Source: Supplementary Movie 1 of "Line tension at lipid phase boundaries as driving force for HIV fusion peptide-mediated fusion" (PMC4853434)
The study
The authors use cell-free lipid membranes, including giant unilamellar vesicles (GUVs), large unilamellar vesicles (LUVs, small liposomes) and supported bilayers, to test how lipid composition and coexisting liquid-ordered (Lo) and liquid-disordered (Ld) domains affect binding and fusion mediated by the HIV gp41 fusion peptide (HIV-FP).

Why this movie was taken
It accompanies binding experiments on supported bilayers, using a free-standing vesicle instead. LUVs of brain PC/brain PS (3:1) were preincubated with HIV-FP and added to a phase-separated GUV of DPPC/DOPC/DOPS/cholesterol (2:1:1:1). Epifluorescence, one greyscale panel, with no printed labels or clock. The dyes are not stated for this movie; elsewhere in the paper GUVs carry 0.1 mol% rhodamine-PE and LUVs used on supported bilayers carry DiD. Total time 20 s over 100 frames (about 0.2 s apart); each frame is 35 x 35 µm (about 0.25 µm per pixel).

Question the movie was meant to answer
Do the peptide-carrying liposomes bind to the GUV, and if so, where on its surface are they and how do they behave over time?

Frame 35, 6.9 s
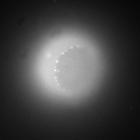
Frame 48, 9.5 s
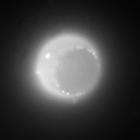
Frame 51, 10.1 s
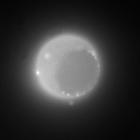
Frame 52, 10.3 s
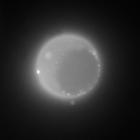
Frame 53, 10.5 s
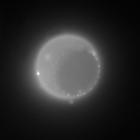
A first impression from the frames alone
The boundary seems to gain a liposome: an extra bead appears in a gap that was empty at similar focus about 9 s earlier. Seen: at 6.7-7.3 s five clear beads on this stretch have gaps of about 2.5, 2.3-2.4, 1.8-2.0 and 1.8-1.9 µm. At 16.6-17.0 s the same gap sequence recurs (about 2.6, 2.4, 1.9, 2.1 µm), but the second gap now holds an additional soft bead, the one called the 'loose cluster'. The fourth gap also shows an extra spot, although hints there at 1.6-7.9 s make that one less certain. Inference: the old beads stayed and a liposome was added. It may be the interior particle last seen about 0.8 µm from the lower bead of that gap at 7.3 s. This would revise the reading that every bead was merely revealed by focus. It would mean the edge can still recruit liposomes from the adjoining membrane while keeping its existing beads. The capture itself falls in a focus gap and was not seen. A dim bead lost in blur at 7 s, or splitting of a neighbouring cluster, could look the same.

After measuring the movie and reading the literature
A lipid domain's edge gains a bright bead
On one giant vesicle, one of five gaps examined along a lipid domain's edge gains a bright spot, probably a small liposome, while the neighbouring beads stay in place; where the spot came from was not seen.

What could not be tested comes first: the arrival itself fell out of focus, the movie has one grey channel, and no control movie of this kind exists. So the gain of a bead can be judged; its source and cause cannot.

Small liposomes carrying the HIV fusion peptide line the border of a dim domain (presumably liquid-ordered) on a giant vesicle. The first reader noticed that one gap in this bead chain, empty at about 7 s, holds a bead at 16.6 s. The pixels bear this out in 1 of 5 gaps, on one vesicle. The five spacings agree within about 10% before and after, and beads at both ends frame the chain. In that gap the signal rises from 0.21±0.05 of its neighbours (29 frames) to 0.66±0.09 (18 frames) without overlap; a synthetic bead of the later height placed in the early frames reads 0.63. In the blurred frames 40-47 the gap reads 0.37, against 0.78 with a synthetic bead, and 0.67-0.82 at frames 80-82; only a faint bead could hide there. Neighbours brightened in step, which argues against splitting. The reader's other candidate, in the fourth gap, was already present.

Where did it come from? A soft spot inside the dim domain lay mostly 1.5-2.0 µm from the gap's lower bead until frame 29, then 0.8-1.0 µm by frames 31-36. Later its place is nearly empty and the extra bead sits about 1 µm along the edge. But three measurements speak against a simple capture. A weak spot at frames 42-45 may be the particle wandering back. The extra bead is brighter than the particle and may be two spots. And another inner spot, near the first bead, stayed inside the domain through frames 86-98. I put a true gain at about 88% and an interior origin at about 50%. Any single spot might also be debris, since the paper's vesicles of related composition show a few bright spots with no liposomes mentioned.

The paper reports boundary preference and says of this movie that liposomes move along with the interfaces; its supplementary counts are static. I found no description of an arrival. Theory predicts attraction of fusion peptides to raft edges (PMC5983600), and DNA tiles collect there (PMC10214452). What is left as new is one bead gained beside beads that stayed: an expected process, caught once and incompletely.

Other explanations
(a) Bead present early but hidden by blur, about 5%. Against: sharp flanks at frames 10-38 and injected beads recovered in both sharp and blurred frames. For: late beads have higher contrast (flank 31 vs 20) and a faint bead could hide in frames 40-47.
(b) A flank bead split, about 4%. Against: b1-b4 brighten together (27.7/17.7, 34.0/22.3, 30.0/18.9, 20.6/11.7) and b2/b3 is 1.23 late vs 1.22 early.
(c) The chain slid and different beads are compared, about 3%. Against: five gaps match within about 10%. For: not followed through frames 51-73.
(d) Gain real, but the particle came from solution or the bright phase, about 38%. For: a particle is visible just outside the vesicle and a large bright one in the adjacent bright phase; the extra bead is brighter than P; P may have left. Against: P was next to this gap when last clear and its place is later empty.
(e) A floating particle in the line of sight, under 2%. Against: stays with the chain for 18 frames.
(f) The added spot is vesicle debris rather than an LUV: cuts across the above, cannot be excluded in one channel.

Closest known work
Nearest: PMC4853434 (the source, opened in passages). Same system; boundary preference and beads moving with the boundary are reported. Left as new: one gap gaining a bead while its neighbours stay.
PMC5983600 (opened in passages): theory that raft boundaries attract HIV fusion peptides. Same expected direction; peptides and calculation, not tracked liposomes. It cites Yang 2015 and Yang 2017 as experimental precedents; my searches did not return these and I did not read them.
PMC10214452 (opened in passages): DNA-origami tiles accumulate at the Lo/Ld line of GUVs. Same interfacial trapping; different object, ensemble profiles in the passages read.
PMC8517973 (abstract only): diffusion of membrane-bound lipid vesicles; the abstract as shown does not mention a phase boundary.

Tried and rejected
Fourth-gap spot as a gain: rejected, present before. Hidden-by-blur, splitting and slippage: tested by injection in sharp and blurred frames, brightness ratios and gap lengths. Absolute brightness not used: beads rise about 1.6-fold together, as display scaling, focus or vesicle-dye fading would give. Continuous track of P from frame 38 to 83: failed. Movie 2 displacements cannot test edge capture.

